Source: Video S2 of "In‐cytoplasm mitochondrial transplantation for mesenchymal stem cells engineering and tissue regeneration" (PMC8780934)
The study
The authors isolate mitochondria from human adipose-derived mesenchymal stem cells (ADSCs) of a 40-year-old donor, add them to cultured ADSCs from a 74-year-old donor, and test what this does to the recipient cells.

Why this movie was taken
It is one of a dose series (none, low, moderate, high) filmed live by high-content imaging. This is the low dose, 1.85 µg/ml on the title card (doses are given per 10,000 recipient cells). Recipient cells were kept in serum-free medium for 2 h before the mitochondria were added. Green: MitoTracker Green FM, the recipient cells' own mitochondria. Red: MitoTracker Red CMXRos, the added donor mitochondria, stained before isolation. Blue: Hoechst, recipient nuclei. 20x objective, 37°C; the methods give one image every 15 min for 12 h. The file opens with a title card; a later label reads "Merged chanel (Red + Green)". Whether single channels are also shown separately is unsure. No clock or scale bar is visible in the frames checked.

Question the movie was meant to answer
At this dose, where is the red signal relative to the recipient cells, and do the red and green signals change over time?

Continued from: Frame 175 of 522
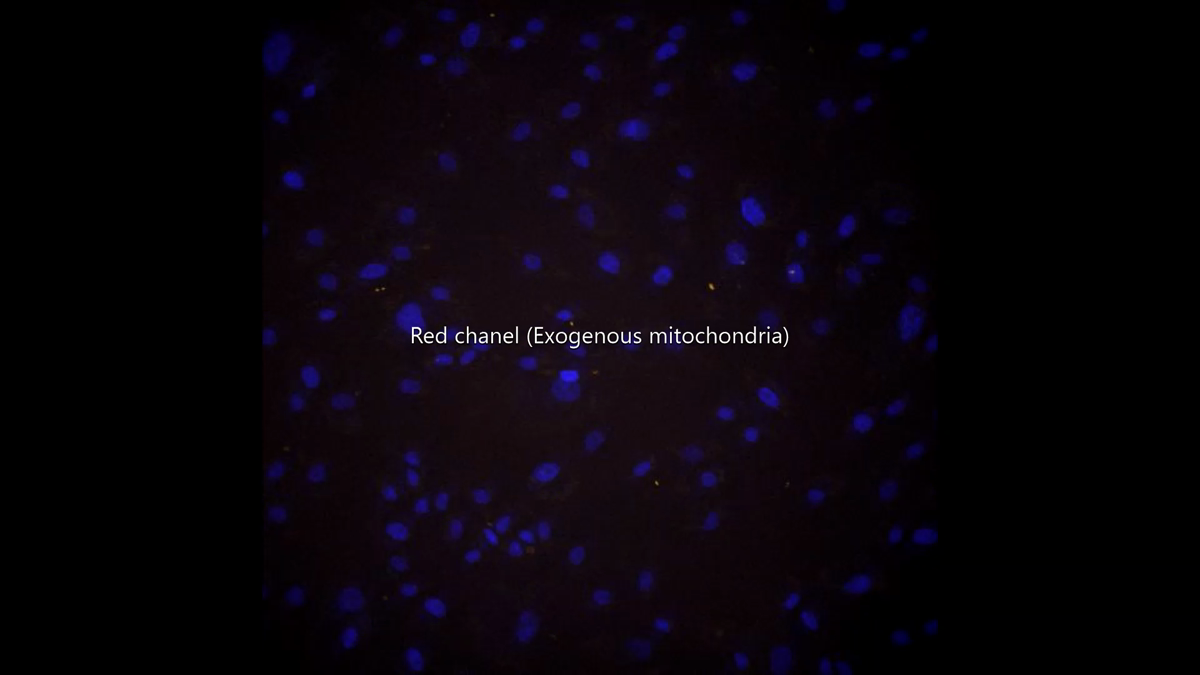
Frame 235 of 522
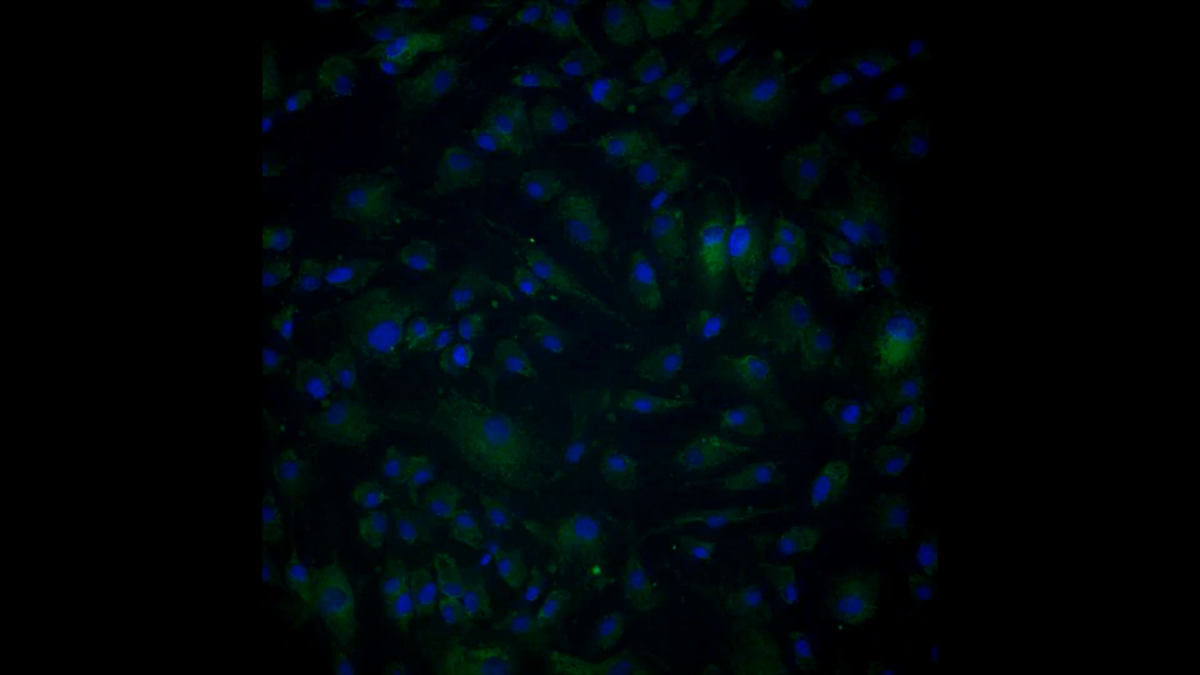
Among the crawling recipients, donor contact settles at a few sites. The number of bright CMXRos-positive specks levels off at about seven or eight, though fainter ones keep being added. The original pair comes apart, its two dots separating from well under one nuclear length to about one. The brightest clump slides along by more than a nuclear length before nearly stopping. A speck over the nucleus of a cell to its right keeps its place as that nucleus shifts, so it probably travels with that cell. A faint CMXRos haze also surrounds many nuclei by now; weak delivery or dye spread could cause it, and internalisation is not shown. The cells themselves slow, with typical nuclear movement per image about half its early value. The bright nucleus slides partly off the pale one, supporting cells passing over each other.

MitoTracker Green then reveals the recipients' own mitochondria, concentrated around nuclei and extending into spindle-shaped processes, although the image is weak and soft. The nuclei are back in their first arrangement, so the display has restarted at the first time point, and this is not a response to donor material. Signal varies widely between cells, perhaps through differences in mitochondrial mass, dye loading or cell thickness. Bright specks outside cell bodies need not be host mitochondria.

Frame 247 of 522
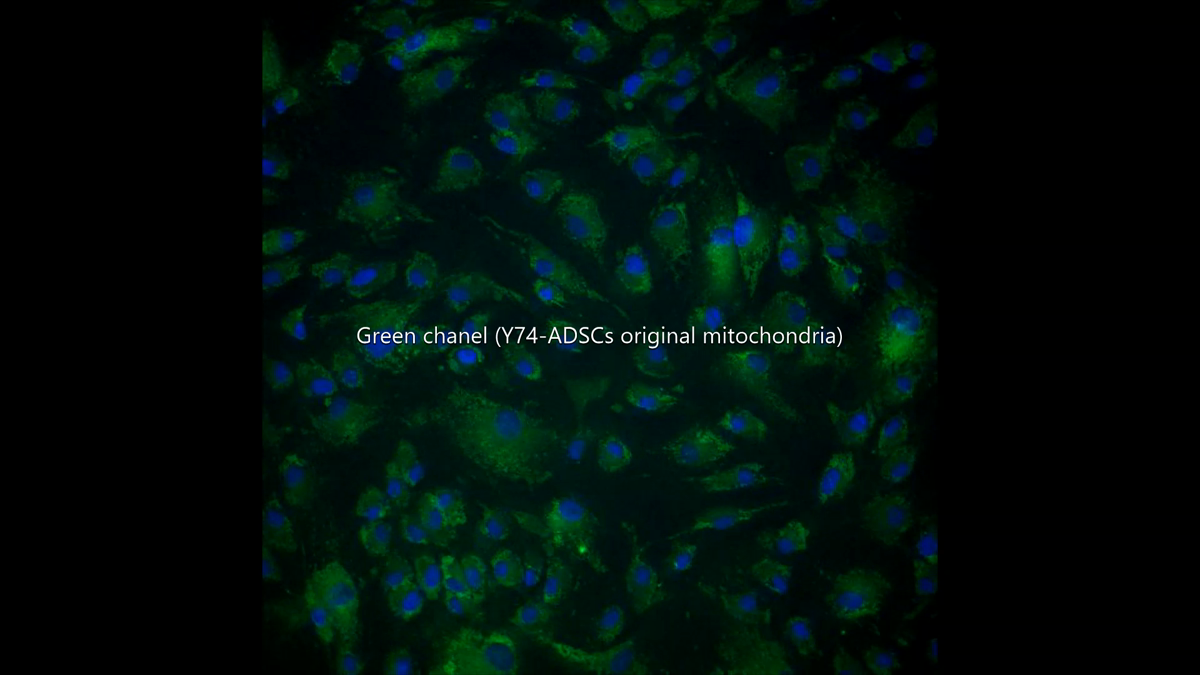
The recipients' own mitochondria now stand out as granules and short threads that ring most nuclei and run into the cell extensions, and the label confirms this channel. The large flat cells carry many scattered granules too, so mitochondria fill even their thin, spread cytoplasm. MitoTracker Green jumps across nearly the whole field, after a held image, in a single image step. Recovered focus, continued dye loading or changed exposure could explain that better than mitochondrial growth, which takes far longer.

Crawling continues. One bright clump near the lower cell group shifts together with the adjacent nucleus over two steps, while some neighbouring nuclei barely move, so it is probably carried by that cell. Whether it is donor material or a dense host cluster cannot be told from this channel.

The pair of small, bright nuclear bodies seen at the first donor-channel time point appears again and vanishes at the same step, so this is the same event, not a second one.

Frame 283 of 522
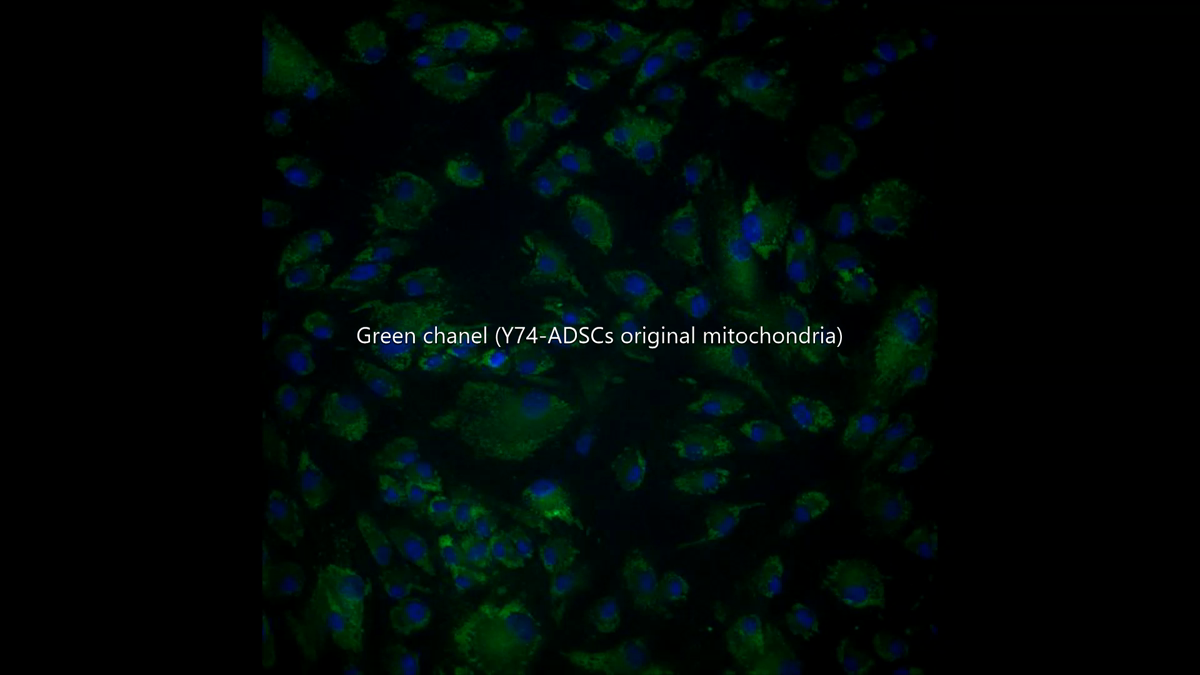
The recipient ADSCs are polarising and pulling in some of their extensions, and their mitochondria move with the cell body. A spindle-shaped cell in the upper centre loses much of its long, mitochondria-lined processes while MitoTracker Green is still bright, so this is probably retraction rather than fading. In the large flat cell, the nucleus travels to one margin, leaving most of the granular mitochondria behind it, as actomyosin and microtubule forces could do during crawling.

In the cell I described as carrying a bright clump, the single spot gives way to several bright granules nearer the nucleus. Tail retraction or dynein-driven transport could draw them inward; they could be host mitochondria, or lysosomes holding dye or autofluorescent material. Another bright patch appears early in the crowded group and persists.

Late in the interval the signal dims across cells and background together, and Hoechst also weakens. Bleaching, illumination or display explains that more readily than mitochondrial loss. Without the CMXRos channel, none of this can be tied to donor mitochondria.

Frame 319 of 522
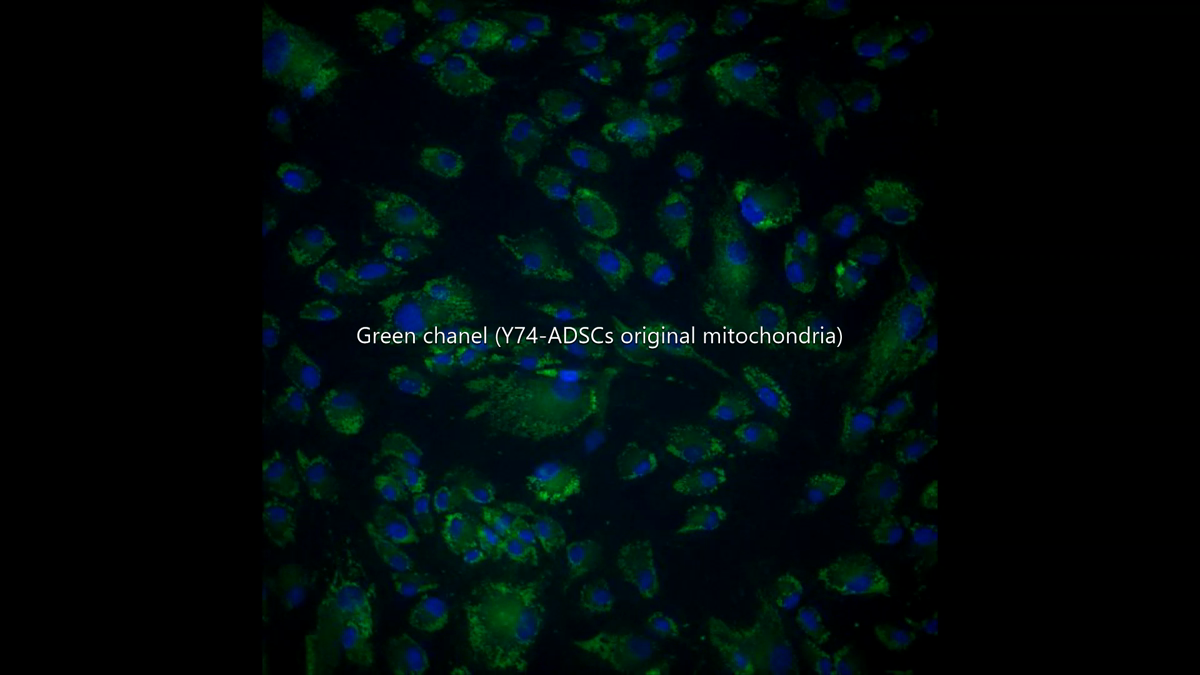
The recipient ADSCs keep migrating, and their mitochondria are being redistributed within moving cell bodies. The large flat cell advances with its nucleus at the front, and from mid-interval a curved row of MitoTracker Green granules builds along that front margin, while radial rows of granules persist toward the rear. Microtubule transport could carry mitochondria forward; in lung fibroblasts, mitochondria also gather at the leading edge of migrating cells (PMC9870082), where they could supply ATP. A thin neighbour lying against the margin could also contribute.

The cell with the small bright nucleus crawls quickly until its nucleus overlaps the large cell's nucleus. Its intense green patch follows and stretches into a streak, so it is probably carried in a narrow tail. The cell below keeps its bright granules on one side of its nucleus, so its polarity holds over this interval.

MitoTracker Green recovers across the culture, unevenly but with sharper granules. This weakens bleaching as my explanation for the earlier dimming and favours focus, illumination or display. Donor involvement cannot be judged in this channel.

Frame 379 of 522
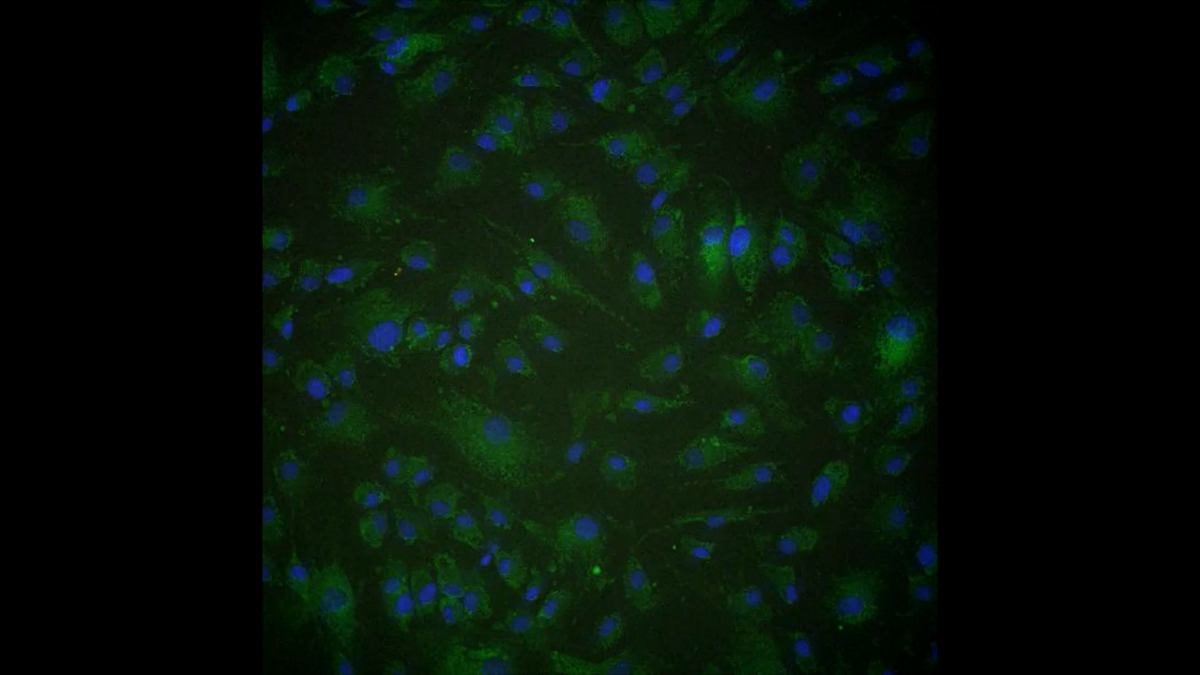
The recipient ADSCs end the host-channel sequence more compact and slower, with mitochondria in coarse granules, often near the cell margins. The cell that had kept its granules on one side of its nucleus now spreads them into a looser arc, and its crowded neighbours loosen. The small bright nucleus stays against the large flat cell's nucleus while its green streak shortens, suggesting slower travel and tail retraction.

Nuclei then return to their first arrangement and the upper spindle cell's long processes reappear, so the sequence has restarted, now with CMXRos and MitoTracker Green combined. Against this softer early view, the later cells look rounder, with fewer extensions. The untreated companion movie, which starts sharp, shows the same compaction, slowing and coarsening to a similar degree, so donor mitochondria are not needed for it. Serum deprivation, light stress or time under these culture conditions are better candidates.

Donor signal is sparse: one orange-tinted pair of specks lies just outside a nucleus, with uptake unproven. The bright clump near the lower cells shows no obvious CMXRos, making donor origin less likely.

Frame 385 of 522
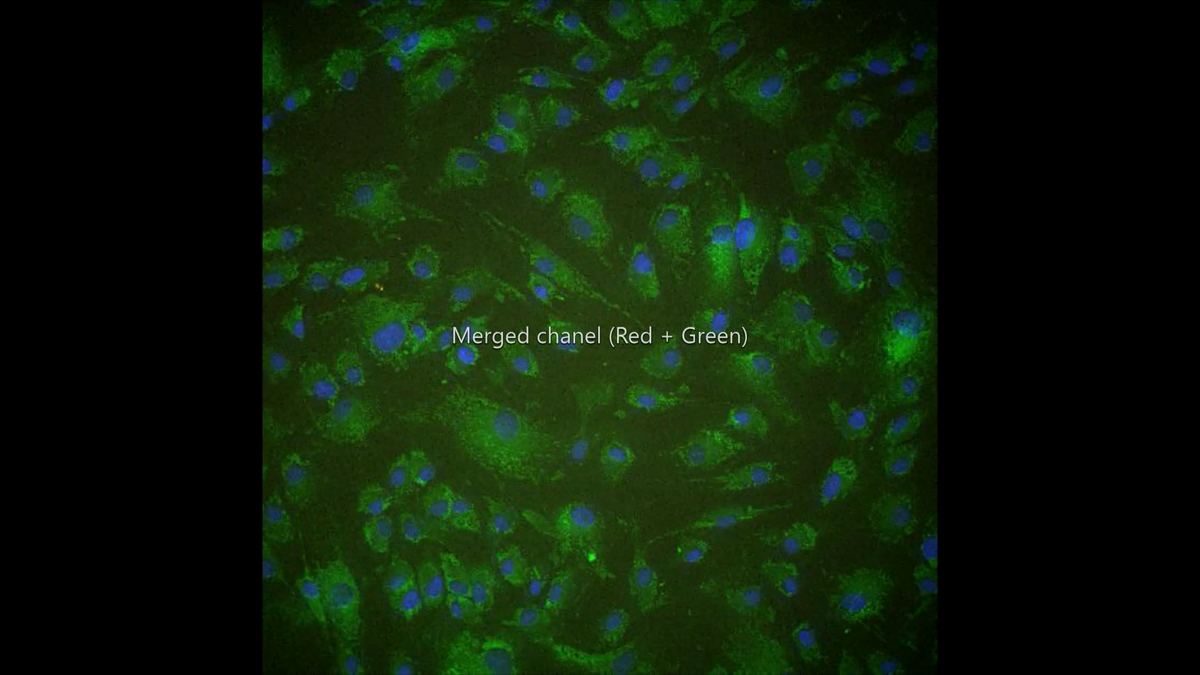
The recipient ADSCs make one crawling step, and the donor clump does not follow its nearest cell. The label confirms the merged channels, and after a held image this appears to be the same early step seen in the red and green sequences, so it is not independent evidence.

The merge adds cellular context. The orange-tinted donor pair moves away from the nucleus it lay nearest, while that nucleus shifts slightly the other way. It ends in the dim gap between the elongated cell's mitochondria-lined margin and the large-nucleus cell. A loosely held clump would do this, although a thin, mitochondria-poor cell edge could lie beneath it, so uptake is still unproven.

MitoTracker Green jumps in nearly every cell, while the cell-free background also rises and turns slightly warmer. Focus, exposure or display explains that better than mitochondrial growth or donor dye spreading into hosts. The bright clump near the lower cells again shifts with its neighbouring nucleus, without obvious CMXRos.

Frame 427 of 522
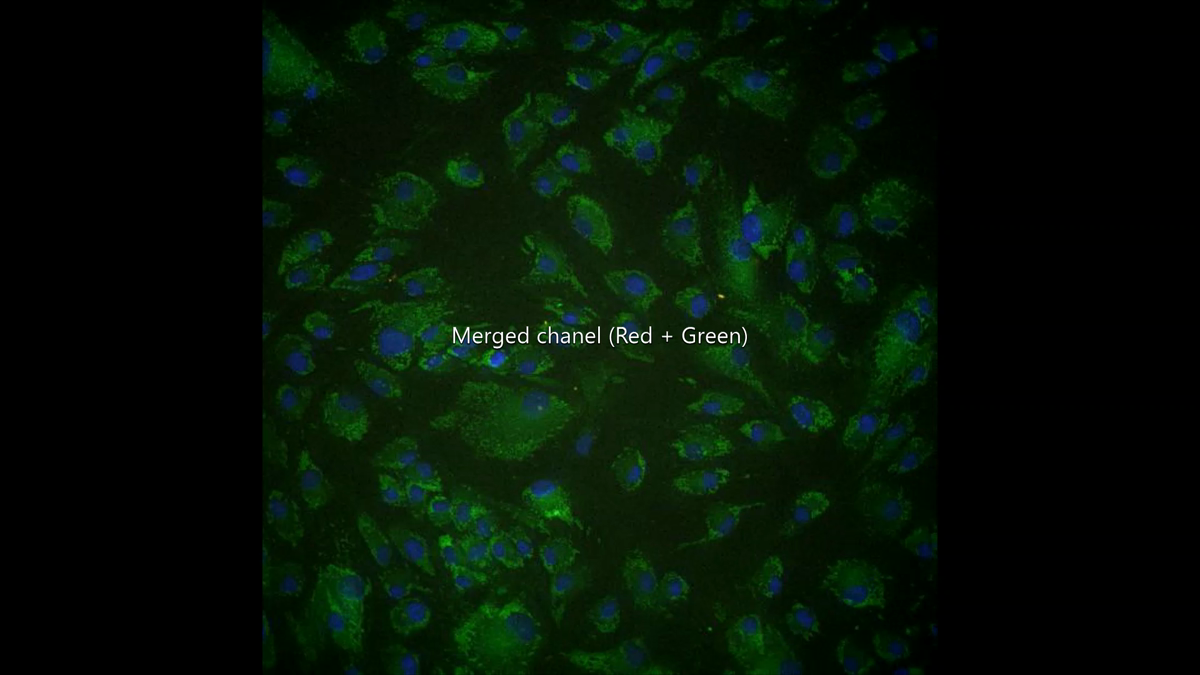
Donor material now dots the culture at a few scattered points, while the merged view shows no obvious CMXRos on the recipients' own mitochondria. That does not exclude weak spread: the donor channel of this same period has a faint CMXRos haze that increasingly follows the host mitochondria, too dim to show beneath the MitoTracker Green signal. Dye passing to the hosts or many small donor fragments could cause it; fusion is not shown.

The original orange pair persists in the narrow space beside the elongated cell as its right-hand neighbour crawls up to it. That keeps attachment to either cell margin, or to the substrate, possible. Elsewhere, a larger clump appears in a cell-free gap, is missing from the next image, returns fainter and is then gone, as loose material moving in and out of the focal plane would.

By the end, new specks lie beside an upper-right cell, just ahead of the large flat cell and over its nucleus. The last is probably on the cell surface or in cytoplasm above or below the nucleus, rather than inside it. Because the background darkens in the same final step, better contrast may contribute. This replays the rise in specks seen in the donor channel, so it is not independent confirmation.

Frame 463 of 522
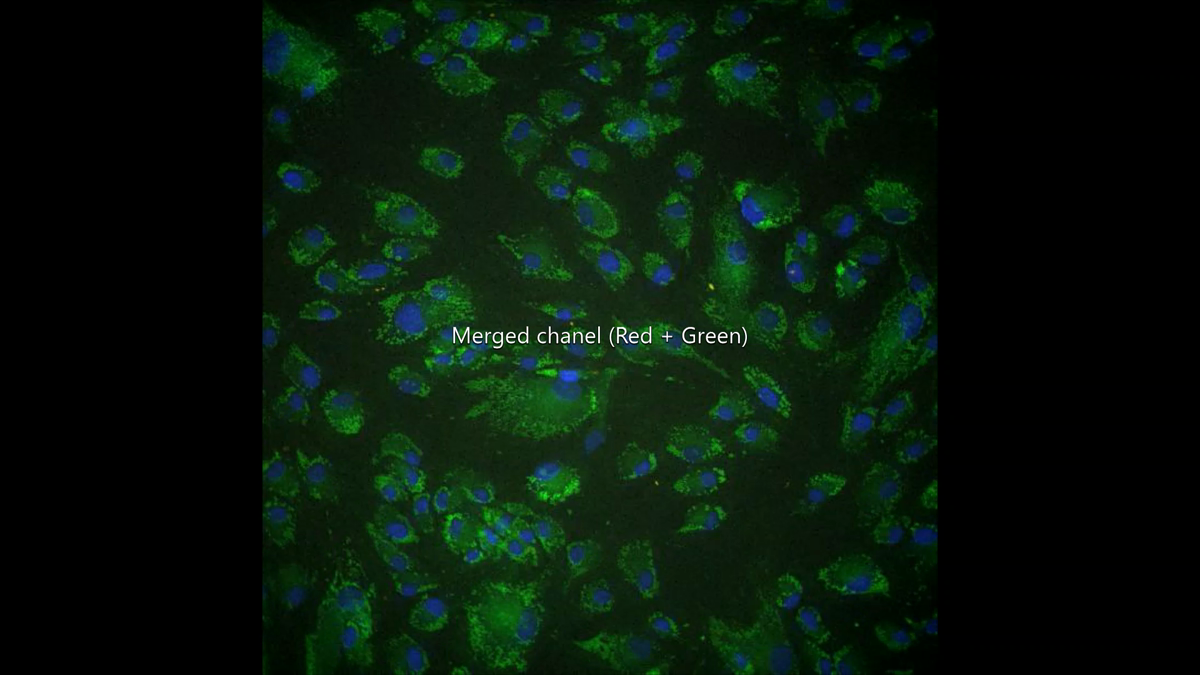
Donor material keeps a few footholds between crawling recipients, but contact elsewhere is brief. The speck over the large flat cell's nucleus is missing by the next image and does not return, so it now looks like transient overlap or loose material. The one ahead of that cell's margin fades but leaves faint dots nearby, and by the end an orange speck lies just in front of the small bright nucleus that is crossing there. It could be the same material or a new arrival.

The original pair stays by the elongated cell as its right-hand neighbour moves away onto the large-nucleus cell, making attachment to that neighbour less likely. Another, brighter donor clump stays beside a long cell while the rounder cell to its left moves off. A third persists from early in the interval just outside a small cell's visible mitochondria. Substrate adhesion or attachment to a thin cell edge could hold them; uptake remains unshown.

The small bright nucleus again reaches the large cell's nucleus, and granules line that cell's front, replaying the host channel. Neither those granules nor the trailing green streak shows obvious CMXRos, supporting redistribution of host mitochondria rather than donor delivery.

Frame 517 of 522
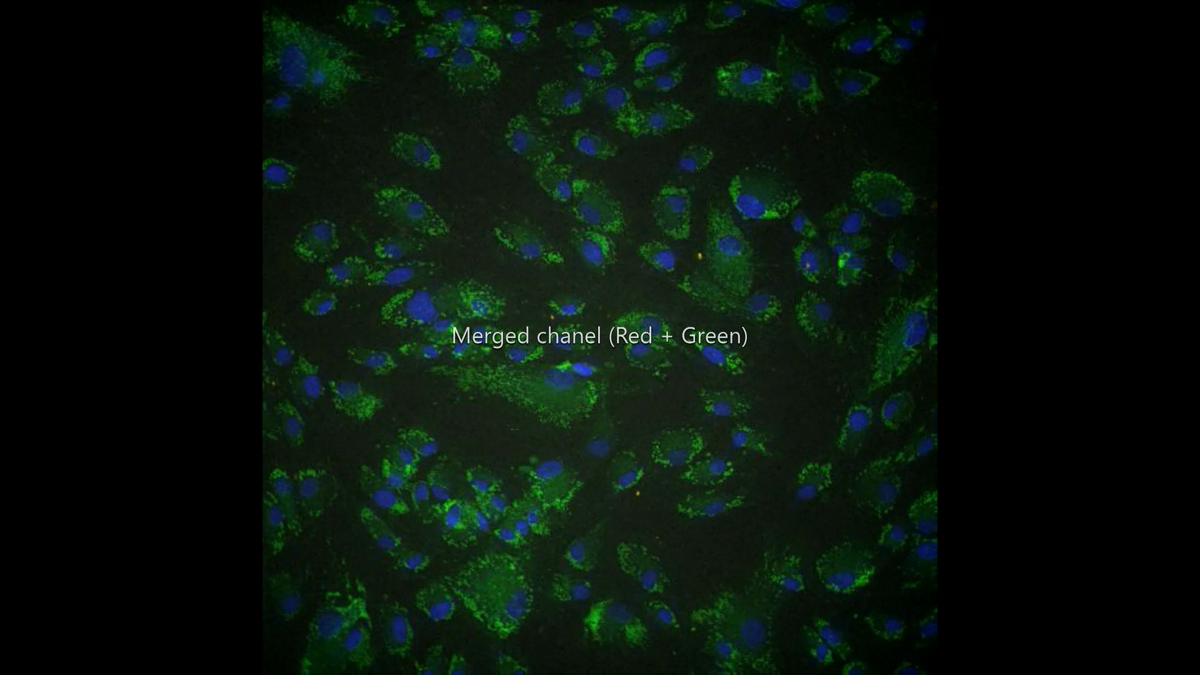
Donor specks stay sparse at the end of the merged sequence, but some now seem to travel with particular recipients. The clump just outside a small cell's visible mitochondria changes position around that cell, yet ends displaced in nearly the same direction and distance as its nucleus. This weakens substrate adhesion there and favours attachment to a thin edge, or cargo held within one. A CMXRos-positive speck also stays over the nucleus of a cell to the right of the long cell as that nucleus shifts, making it a good candidate for cell-borne material, though surface attachment remains possible.

The original pair splits: its dots drift apart to about one nuclear length and move opposite to the elongated cell's nucleus, one of them reaching the mitochondria-lined edge of the next cell. It is therefore not rigidly fixed to the elongated cell. The brighter clump beside the long cell moves up past its margin early, then nearly stops, while that cell's nucleus moves much less.

The large flat cell draws its rear into a tapered tail, and the small nucleus slides across its nucleus up to the speck lying ahead. Host mitochondria move with these shape changes without obvious CMXRos in the merge, though the faint CMXRos haze of the donor channel is strongest at this stage. At this dose, conspicuous delivery is limited to a few cells, and mitochondrial fusion is not shown.

